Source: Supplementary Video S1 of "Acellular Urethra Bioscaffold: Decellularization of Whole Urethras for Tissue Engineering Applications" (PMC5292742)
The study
The authors strip pig urethras of their cells and test how human cells, including muscle progenitor cells (MPCs), behave on the remaining matrix or on coatings made from it. The aim is tissue engineering for stress urinary incontinence.

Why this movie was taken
It belongs to the check of the MPCs in standard culture, without urethra matrix, before they were used on the bioscaffolds. Human MPCs (commercial or from healthy donors; which is not stated for this movie) were switched to a myogenic induction medium meant to promote myoblast fusion. The legend gives 12 days of induction; the main text mentions 14. Single panel of living cells in transmitted light; no fluorescent marker is described, and the overall pink-red tint is not described as a stain. "Live" is printed at top right. The legend gives a time frame of 9 s; no clock is printed, and some of the 68 frames are repeats. The printed scale bar reads 50 µm, although the legend says 100 µm.

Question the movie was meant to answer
What do MPCs look like after induction in standard culture, and does anything in the field move or change shape over a few seconds, and if so where and how?

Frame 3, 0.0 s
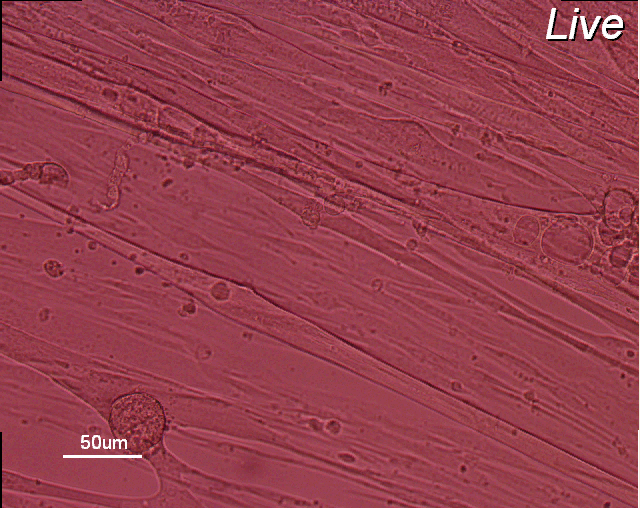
Human muscle progenitor cells have been pushed by induction medium to leave proliferation and form muscle. In myogenic cultures generally, such cells elongate, align and fuse into multinucleated myotubes, which build sarcomeres. When the membrane depolarises, calcium released from the sarcoplasmic reticulum lets myosin pull on actin, and a mature enough myotube can twitch without a nerve. The movie asks whether anything here moves within seconds, as a twitch would, whereas fusion and migration take minutes to hours.

The culture now looks like a late, aligned myogenic layer. Long, thin cells run nearly parallel, and a broad, tapering strap crosses most of the field between them, with a shape that suits a myotube. Fusion remains unproven, because I cannot count nuclei inside it, and no clear cross-striations are resolved in this unstained view. Thinner neighbours may be unfused progenitors or fibroblast-like cells.

Some cells look less healthy or less attached: a large, granular rounded body sits on a spread cell at the lower edge, probably a rounded-up cell or a retracted myotube, and large clear vesicles cluster at the end of one bundle. Beaded fragments and small granules beside the bundles are probably remnants of dying cells. One frame cannot show whether any cell is contracting.

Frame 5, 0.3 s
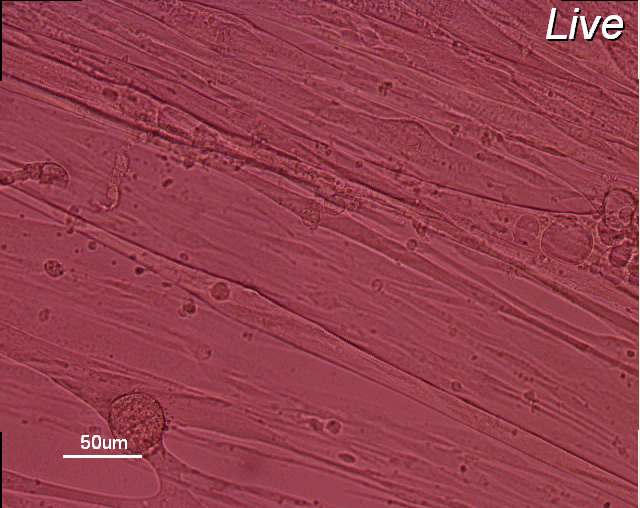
The broad strap cell now moves within a fraction of a second, most likely the start of a twitch. The kink in its edge slides about 4 µm (by the printed bar) along its long axis toward the far end, the end away from the beaded remnant, and the granules in its cytoplasm go with it by about 3 µm. Nearby debris and the round body stay put, so the stage has not drifted. The movement is also too fast for crawling or fusion.

A calcium-triggered pull of myosin on actin would explain it. Because the contents slide rather than stay centred, the strap probably shortens unevenly, with more shortening toward the far end, while the near part is stretched. A cell tugging on the far end should move the granule beyond the kink at least as far as the kink itself, so its smaller shift favours shortening within the strap. A pull from outside the field still cannot be excluded, and only a return stroke would show a full twitch.

The round body that seemed to lie inside the strap does not move with it, so it probably sits above or below. The vacuolated end of the bundle and the spread cell beneath the rounded granular cell shift too, by only about 0.3 to 0.5 µm and roughly the opposite way, so the strap may not be the only cell pulling.

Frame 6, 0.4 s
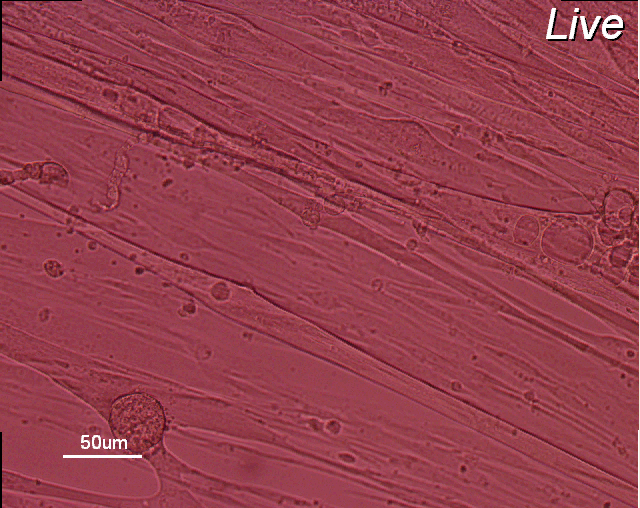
The strap cell now gives the return stroke, so the earlier pull was most likely a brief twitch followed by relaxation. Its kink slides back about 4 µm and the cytoplasmic granules about 3 µm, the same distances they had moved the other way, within about 0.1 s. Nearby debris and the round body over the strap stay still, so the recoil belongs to the cells. The spread cell under the rounded granular cell slips back by a few tenths of a micrometre at the same time.

In muscle generally, SERCA pumps return calcium to the sarcoplasmic reticulum, myosin lets go of actin, and stretched elastic elements restore the length. Human myotubes in other work clear calcium slowly, with a decay time near 0.9 s after a stimulus train [PMC4545874], so so quick a recoil suggests a small, short calcium release here. The stretched near part and the anchored ends probably supply the recoil, although active shortening of that part could also pull the contents back. A pull and release by an attached cell outside the field is also still possible.

Such a fast, reversible movement favours working contractile machinery, but one cycle does not show rhythm, and fusion still cannot be judged.

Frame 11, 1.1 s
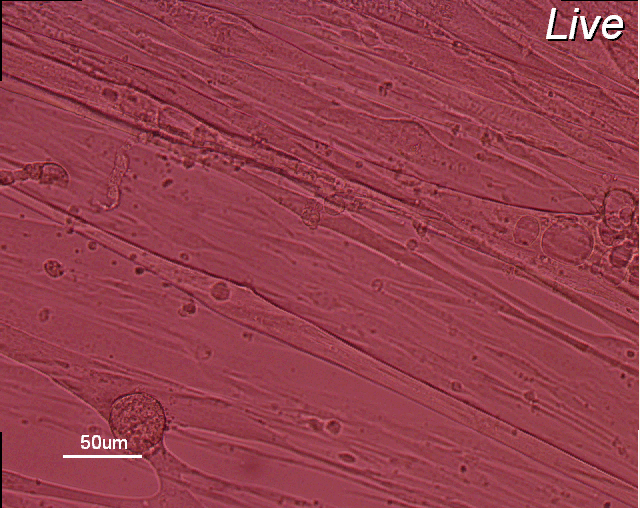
The strap cell now rests: at 1.0 and 1.1 s its kink and cytoplasmic granules lie where they had recoiled to, and its edges keep their shape. The strap is not refreshed between 0.4 and 1.0 s in the recording, so a brief twitch in that gap would be missed and the true pause could be shorter than 0.7 s.

The unchanged position suggests that the recoil ended at the cell's resting length. It weakens the idea that active shortening of the near part pulled the contents back, since that pull would then have to be held or to relax without visible movement. More probably calcium is low again, few myosin heads are pulling, and passive tension between the anchored ends sets the shape. In cultured myotubes generally, spontaneous twitches are separated by such quiet periods, until the membrane fires again.

The vacuolated end of the bundle eases back the last 0.2 µm or so of its small shift and then rests too, and no neighbouring cell gives a visible delayed contraction. Whether the strap cell will repeat its twitch is still open.

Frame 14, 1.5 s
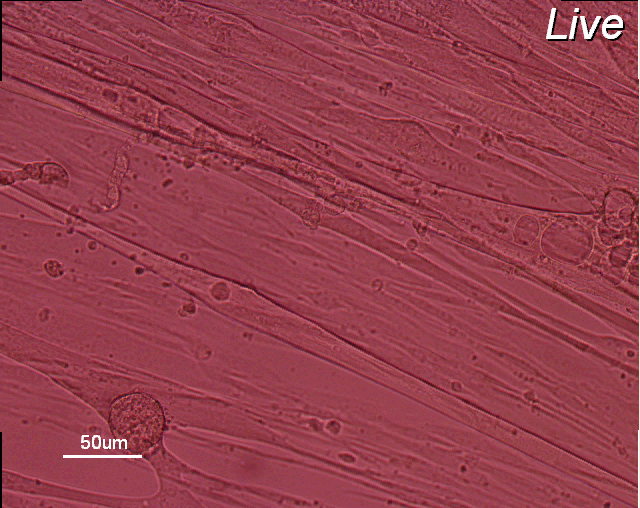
The strap cell begins a second pull, so its contractile machinery has probably recovered and fired again. It is still at rest at 1.3 s. By 1.5 s its kink has slid about 2 µm along the cell toward the far end, the same direction as the first pull. The round body over the strap and the nearby debris stay still, so this is not stage drift, although a return stroke is needed to call it a full twitch.

About 1.2 s separates the two pulls seen, subject to the stretch that was not refreshed. Repetition makes a chance tug less likely and fits spontaneous firing. In cultured myotubes generally, the membrane depolarises again once its channels recover and the sarcoplasmic reticulum has refilled with calcium. The shared direction suggests the same uneven shortening, probably set by where myofibrils and anchors lie. An attached cell outside the field could still pull repeatedly.

The bundle moves in step: its vacuolated end and its other end shift about 0.4 µm toward each other, as they would if the bundle itself shortened slightly. The spread cell under the rounded granular cell shifts by a similar amount, while the thin cells between bundle and strap hardly move. Two pulls do not establish a rhythm.

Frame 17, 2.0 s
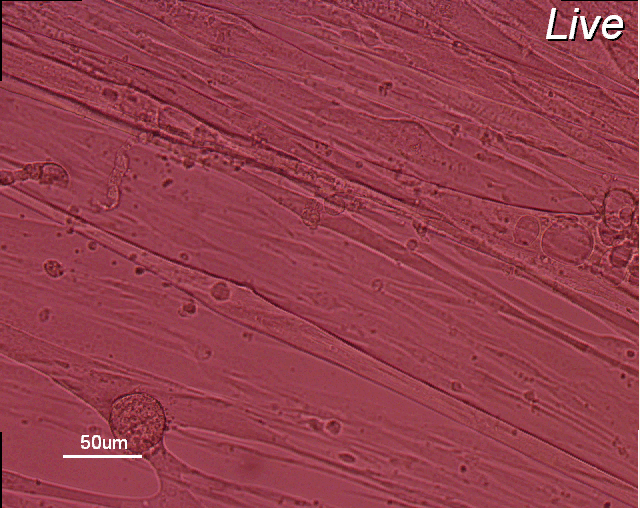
The strap cell relaxes from its second pull and returns to rest, which confirms the second twitch. Its kink slides back about 2 µm and a small cytoplasmic granule farther along about 1 µm, while the round body over the strap and the nearby debris keep their places.

Most of the recoil is over by 1.7 s, and the cell is at its resting shape by 2.0 s. It is smaller than the first recoil, perhaps because less calcium was released or because the peak of the pull fell between frames. As before, falling calcium and passive tension would account for it.

The vacuolated bundle and the spread cell under the rounded granular cell also slip back by about 0.4 µm over the same interval. That small, simultaneous return fits either weak twitches in these cells in step with the strap or a shared mechanical pull, and it cannot tell which. Two cycles still cannot establish a regular rhythm, and a pull from outside the field is not excluded.

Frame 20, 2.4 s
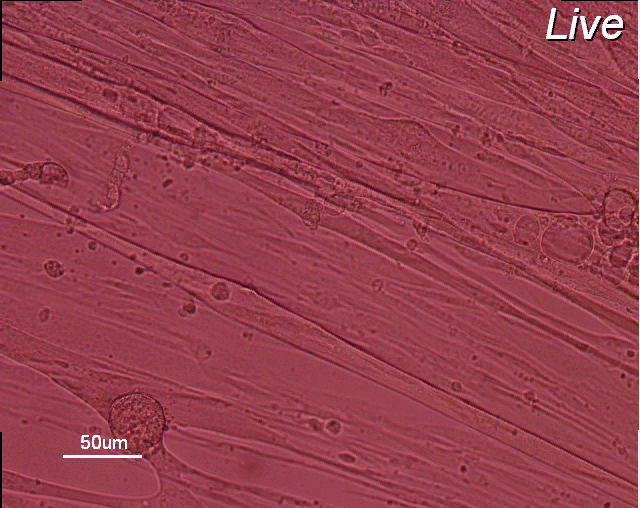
The strap cell starts a third pull, so its membrane has probably recovered and released calcium onto the contractile filaments again. At 2.1 s the cell is still at rest. By 2.4 s its kink looks smoother and sits about 2 µm farther along the cell toward the far end, as in the earlier pulls. The round body over the strap and the debris along its near part hold still, so this is not drift. The return stroke is not yet visible.

This pull comes about 0.9 s after the second, against about 1.2 s between the first two. Repeated frames make those gaps approximate, but the pattern fits spontaneous, roughly once-a-second firing better than a chance tug. The recurring direction points to a fixed mechanical layout, whether in this cell or in an attached one outside the field.

The bundle and the spread cell under the rounded granular cell again shift by about 0.3 µm in step with it, so several cells are either twitching together or being pulled together.

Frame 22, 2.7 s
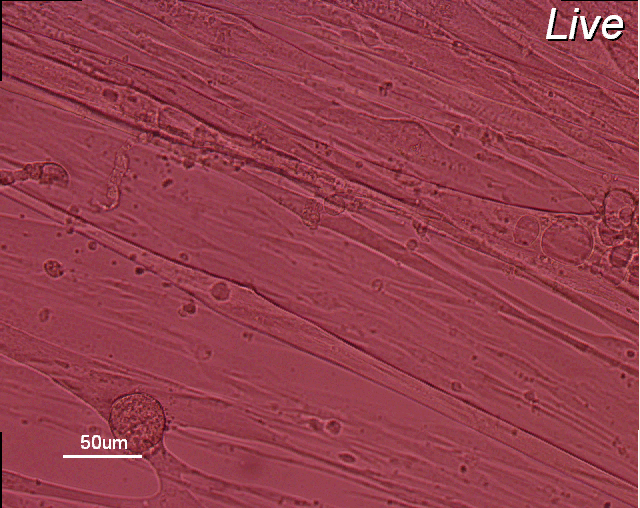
The strap cell completes its third pull and relaxes, which confirms a third twitch. By 2.5 s its kink has travelled about 4 µm from rest toward the far end, as far as in the first twitch, and by 2.7 s it is back to within about 0.6 µm of rest. The round body above or below the cell stays still, so this is the strap's own movement.

The pull was only half developed at 2.4 s and peaked around 2.5 s, so contraction builds over at least 0.1 s and then lets go within a similar time. That is the course expected of one brief calcium release, with myosin detaching as calcium falls and passive tension drawing the cell back. The return of a full-sized pull after the smaller second one also argues that the weaker one was not the start of fatigue.

Three twitches, about 1.2 and 1 s apart, make roughly once-a-second firing plausible. The vacuolated bundle and the spread cell shift and return with the strap by less than half a micrometre, again without a visible lag.

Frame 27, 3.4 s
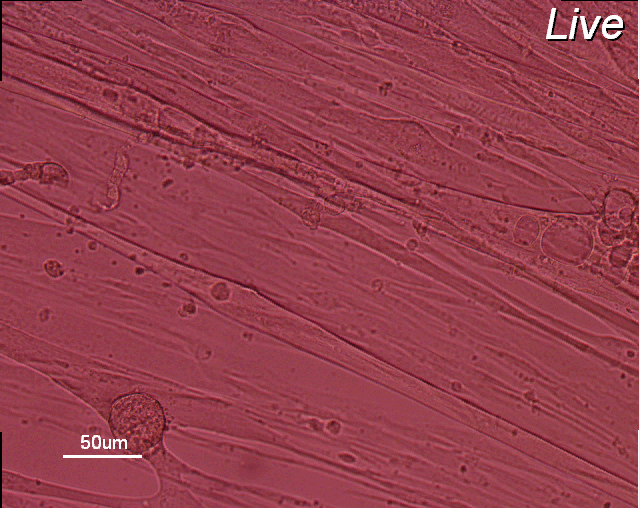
The strap cell finishes relaxing, rests, and then pulls a fourth time. Its kink lies at rest from 2.9 s, and by 3.4 s it has slid about 2.5 µm along the cell toward the far end, with the granules following. The round body over the cell and the debris beside it hold still, so the movement is not drift. The return stroke is not yet visible.

This pull comes about 0.9 s after the third, close to the gap before it, so calcium release and refilling seem to recur at a fairly steady pace of about one per second. A pacemaker-like membrane that drifts back to threshold after each firing would do this, though nothing here reports voltage. The smaller shift may mean a weaker release, or a frame that caught the pull before or after its peak.

The vacuolated bundle and the spread cell under the rounded granular cell again move in step by about 0.2 to 0.3 µm. The thin cells between them and the strap hardly move, so simple dragging through the layer does not readily explain it.

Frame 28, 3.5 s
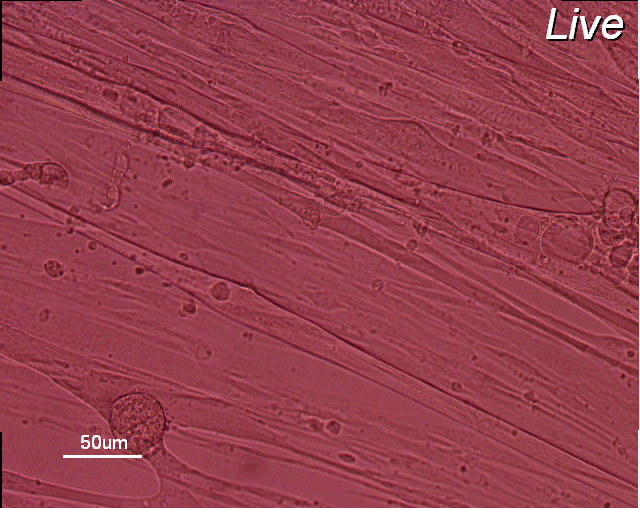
The strap cell relaxes, which completes its fourth twitch. Within about 0.1 s its kink slides back by almost 2 µm and sharpens again, and the granule farther along returns by nearly 1 µm, leaving the cell less than 1 µm from its resting position. The still round body and debris beside it show that the recoil is the cell's own.

The course repeats the earlier twitches: a fast pull, a release that takes no more than a few tenths of a second, and a return to the same shape. Calcium has probably fallen enough for myosin to let go, and passive tension between the anchored ends does the rest. The unfinished last part of the return may be the slow tail of relaxation as the remaining calcium is cleared.

The vacuolated bundle and the spread cell under the rounded granular cell slip back with it by about 0.1 µm.

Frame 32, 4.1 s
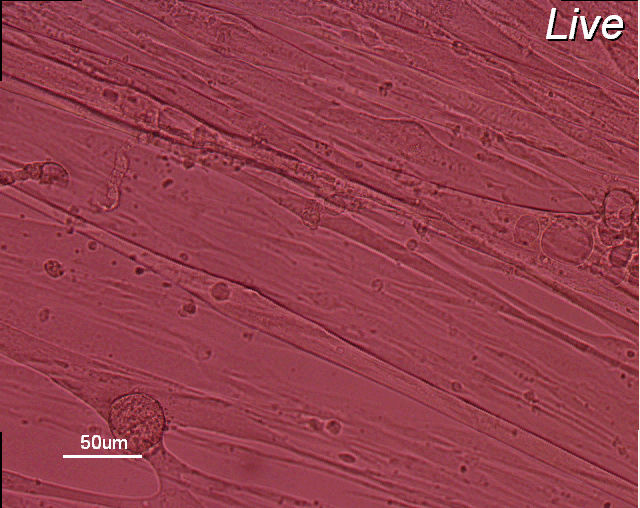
The strap cell pulls again, its fifth pull so far, so its contractile machinery has most likely been triggered once more. It finishes relaxing by 3.7 s and rests through 3.9 s. By 4.1 s its kink has slid about 4 µm along the cell toward the far end. The round body over the strap and the adjacent debris hold still, so the cell moved rather than the stage.

The pull matches the first in size, direction and abruptness, which suggests that similar calcium release acts on the same uneven layout of myofibrils and anchors. It comes about 0.7 s after the pull at 3.4 s, against about 0.9 s before that. Even allowing for repeated frames, this fits repetitive firing at about once a second or slightly faster, rather than isolated twitches.

The two ends of the vacuolated bundle shift toward each other by about 0.3 to 0.4 µm, and the spread cell under the rounded granular cell shifts by a similar amount, at the same moment. Relaxation is not yet visible, and a pull from an attached cell outside the field remains possible.

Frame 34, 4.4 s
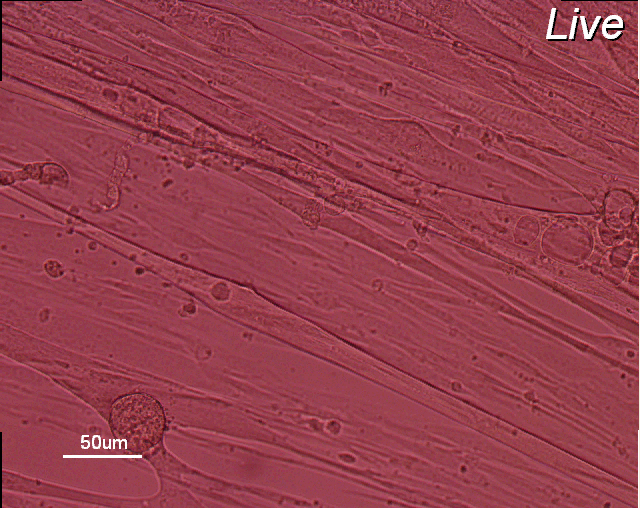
The strap cell relaxes, completing its fifth pull-and-release cycle. Its kink slides about 3.5 µm back between 4.1 and 4.4 s, nearly undoing the last pull. The round body over the strap and the debris beside it stay still, so the recoil belongs to the cell.

Pull and recoil together take about 0.5 s or less. That suits a single brief calcium release followed by SERCA uptake, and argues against a sustained contracture or slow retraction of a damaged cell. The return to nearly the same shape also suggests that its anchors held and passive tension restored its length.

With five cycles at gaps of roughly 0.7 to 1.2 s, repetitive spontaneous twitching with some irregularity is the likeliest reading. The bundle and the spread cell slip back in step by a few tenths of a micrometre. An attached cell pulling from outside the field remains possible, and multinucleation is still unproven.

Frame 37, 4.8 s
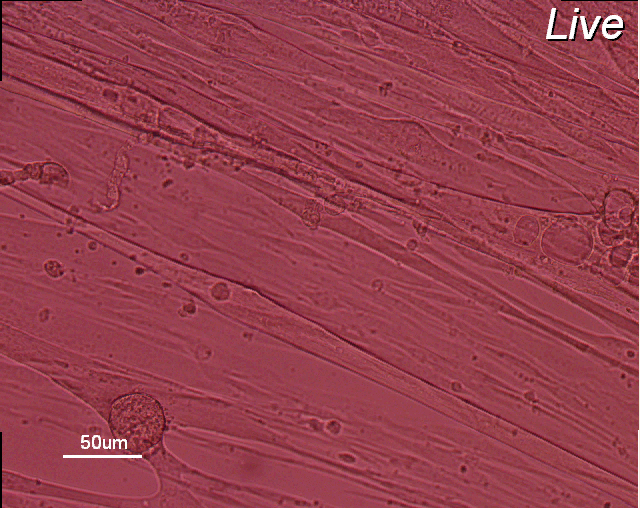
The strap cell pulls again, so its membrane has probably fired soon after the last relaxation. It is still at rest at 4.5 s. By 4.8 s its kink has become smoother and moved about 4 µm along the cell toward the far end. The round body over the strap and nearby debris hold still, which argues against drift. The return stroke is not yet visible.

It starts about 0.7 s after the pull at 4.1 s, the same gap as before that one, though repeated frames make it approximate. Calcium release and filament sliding have therefore recovered fully within that time, since the pull is as large as the last. The shorter gaps than at the start suggest that firing has quickened slightly and is fairly regular.

The two ends of the bundle and the spread cell under the rounded granular cell shift in step by about 0.3 to 0.4 µm. A pull from an attached cell outside the field is still possible.

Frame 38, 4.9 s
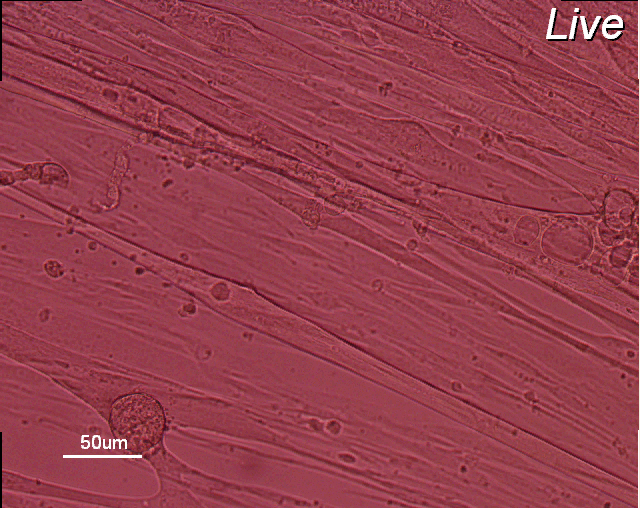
The strap cell relaxes, which completes the twitch that began by 4.8 s, its sixth. Within about 0.1 s its kink slides back by about 3 µm and sharpens again, and the small granule farther along returns by about 2 µm. The round body over the strap and the debris beside it stay still, so the recoil belongs to the cell.

The cell was at rest at 4.5 s, so pull and release together take about 0.4 s or less, like the earlier cycles. That again fits brief calcium release, fast reuptake and passive recoil between the anchored ends. The kink recoils farther than the granule, so the stretch between them had probably been compressed during the pull. That places active shortening inside the strap, beyond the kink, and makes a tug on its far end by an outside cell less likely. The difference is only about 1 µm.

The vacuolated bundle and the spread cell slip back with the strap by about 0.2 to 0.3 µm. Twitching still recurs about every 0.7 s.

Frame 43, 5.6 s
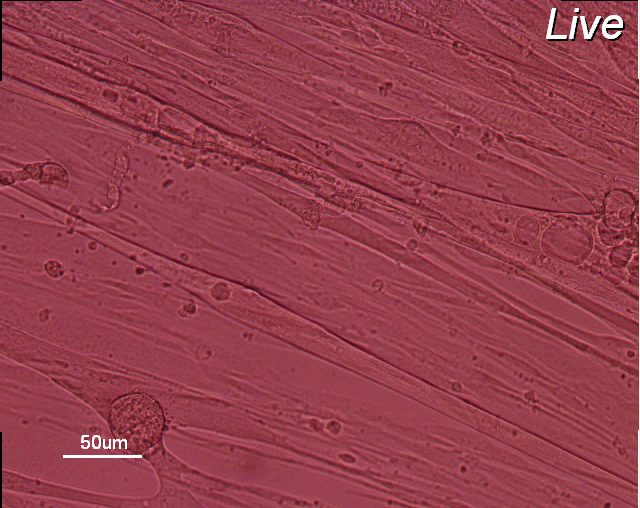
The strap cell pulls a seventh time, so its membrane has most likely fired again. It rests through 5.3 s after the last recoil. By 5.6 s its kink has flattened and slid about 5 µm along the cell toward the far end, the largest shift so far. The round body over the strap and the nearby debris hold still, ruling out stage drift. The return stroke is not yet visible.

This pull follows the one at 4.8 s by about 0.8 s, close to the gaps of about 0.7 s before it. The similar gaps favour sustained repetitive firing over isolated, sporadic twitches, although repeated frames blur the timing. The undiminished pull suggests that calcium stores refill enough between firings, with no obvious fatigue.

The bundle's two ends again shift toward each other by about 0.4 µm, and the spread cell under the rounded granular cell shifts by about 0.5 µm. An attached cell pulling from outside the field remains possible.

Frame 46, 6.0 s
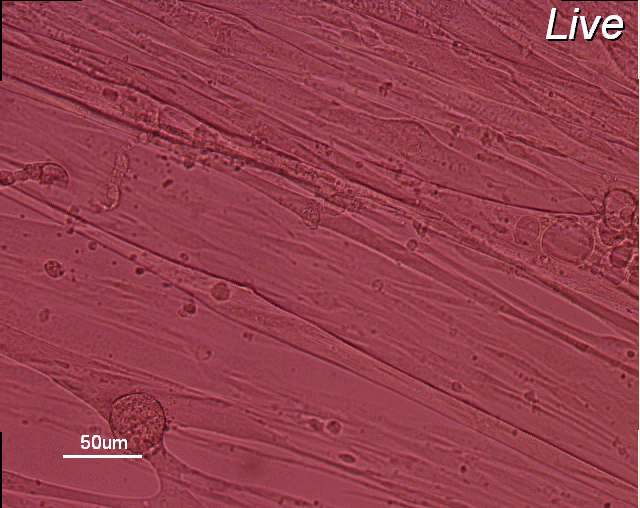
The strap cell relaxes, completing the twitch that began by 5.6 s. Its kink has already come back a little by 5.8 s, when it is still about 3.5 µm from rest, and by 6.0 s it reaches its resting position and sharpens again. The round body over the strap and nearby debris hold still.

At 5.8 s the kink, the nearby cytoplasm and the granule farther along have all come back only part of the way. Relaxation therefore shows no clear order along the cell, and calcium probably falls throughout it at much the same time. The stretched near part then draws the contents back.

Seven twitches, each with nearly full recovery, suggest that calcium reuptake and passive recoil keep pace with this firing rate. The vacuolated bundle and the spread cell return to rest over the same interval, and a pull from outside the field remains possible.

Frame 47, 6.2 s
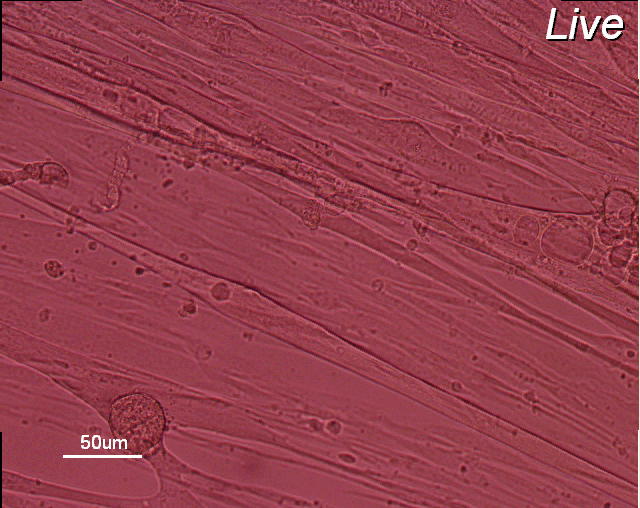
The strap cell pulls again only about 0.2 s after relaxing, so its contractile machinery has probably been triggered an eighth time. The kink slides roughly 5 µm along the cell toward the far end and flattens. The round body over the strap and the nearby debris stay put, which excludes stage drift. The return stroke is not yet visible, so the twitch is still incomplete.

The last five pulls appear at about 3.4, 4.1, 4.8, 5.6 and 6.2 s, gaps of roughly 0.6 to 0.8 s against 0.9 to 1.2 s at the start. This strengthens the case for nearly regular firing that has quickened somewhat, although repeated frames blur the timing. Pull size has risen from about 4 to about 5 µm, so enough calcium probably returns to the sarcoplasmic reticulum between firings, and residual calcium may even add to the next pull.

The bundle's two ends shift by about 0.4 µm in step with the strap. An attached cell pulling rhythmically from outside the field would look similar, but would not readily explain why the kink moves farther than the granule beyond it.

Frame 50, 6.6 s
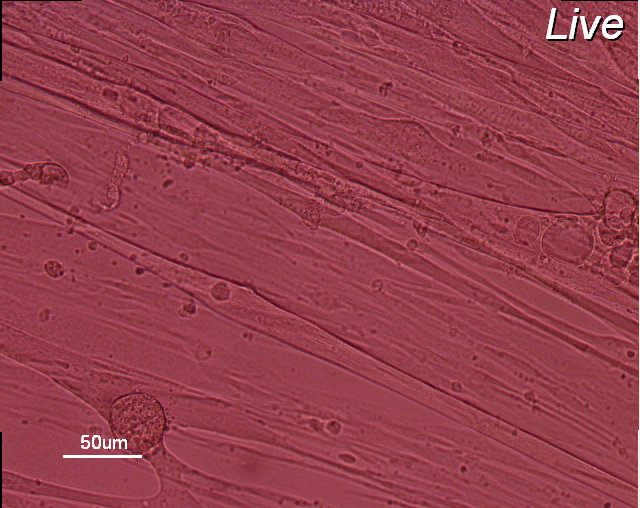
The strap cell relaxes, completing its eighth twitch. Its kink slides back in two visible steps: by 6.3 s it has come about halfway and is still about 2.4 µm from rest, and by 6.6 s it is back at its resting position. The round body over the strap and the nearby debris hold still.

A recoil caught halfway shows that letting go takes longer than 0.1 s here, somewhat slower than the fastest earlier returns. Calcium probably falls over a few tenths of a second, myosin releases actin progressively and the stretched near part draws the contents back. Human myotubes in other work do clear calcium slowly [PMC4545874], so a lingering tail after a large pull is plausible.

Complete recovery again gives no sign of fatigue or contracture. The vacuolated bundle and the spread cell also return to rest by 6.6 s, and an attached cell pulling from outside the field remains possible.

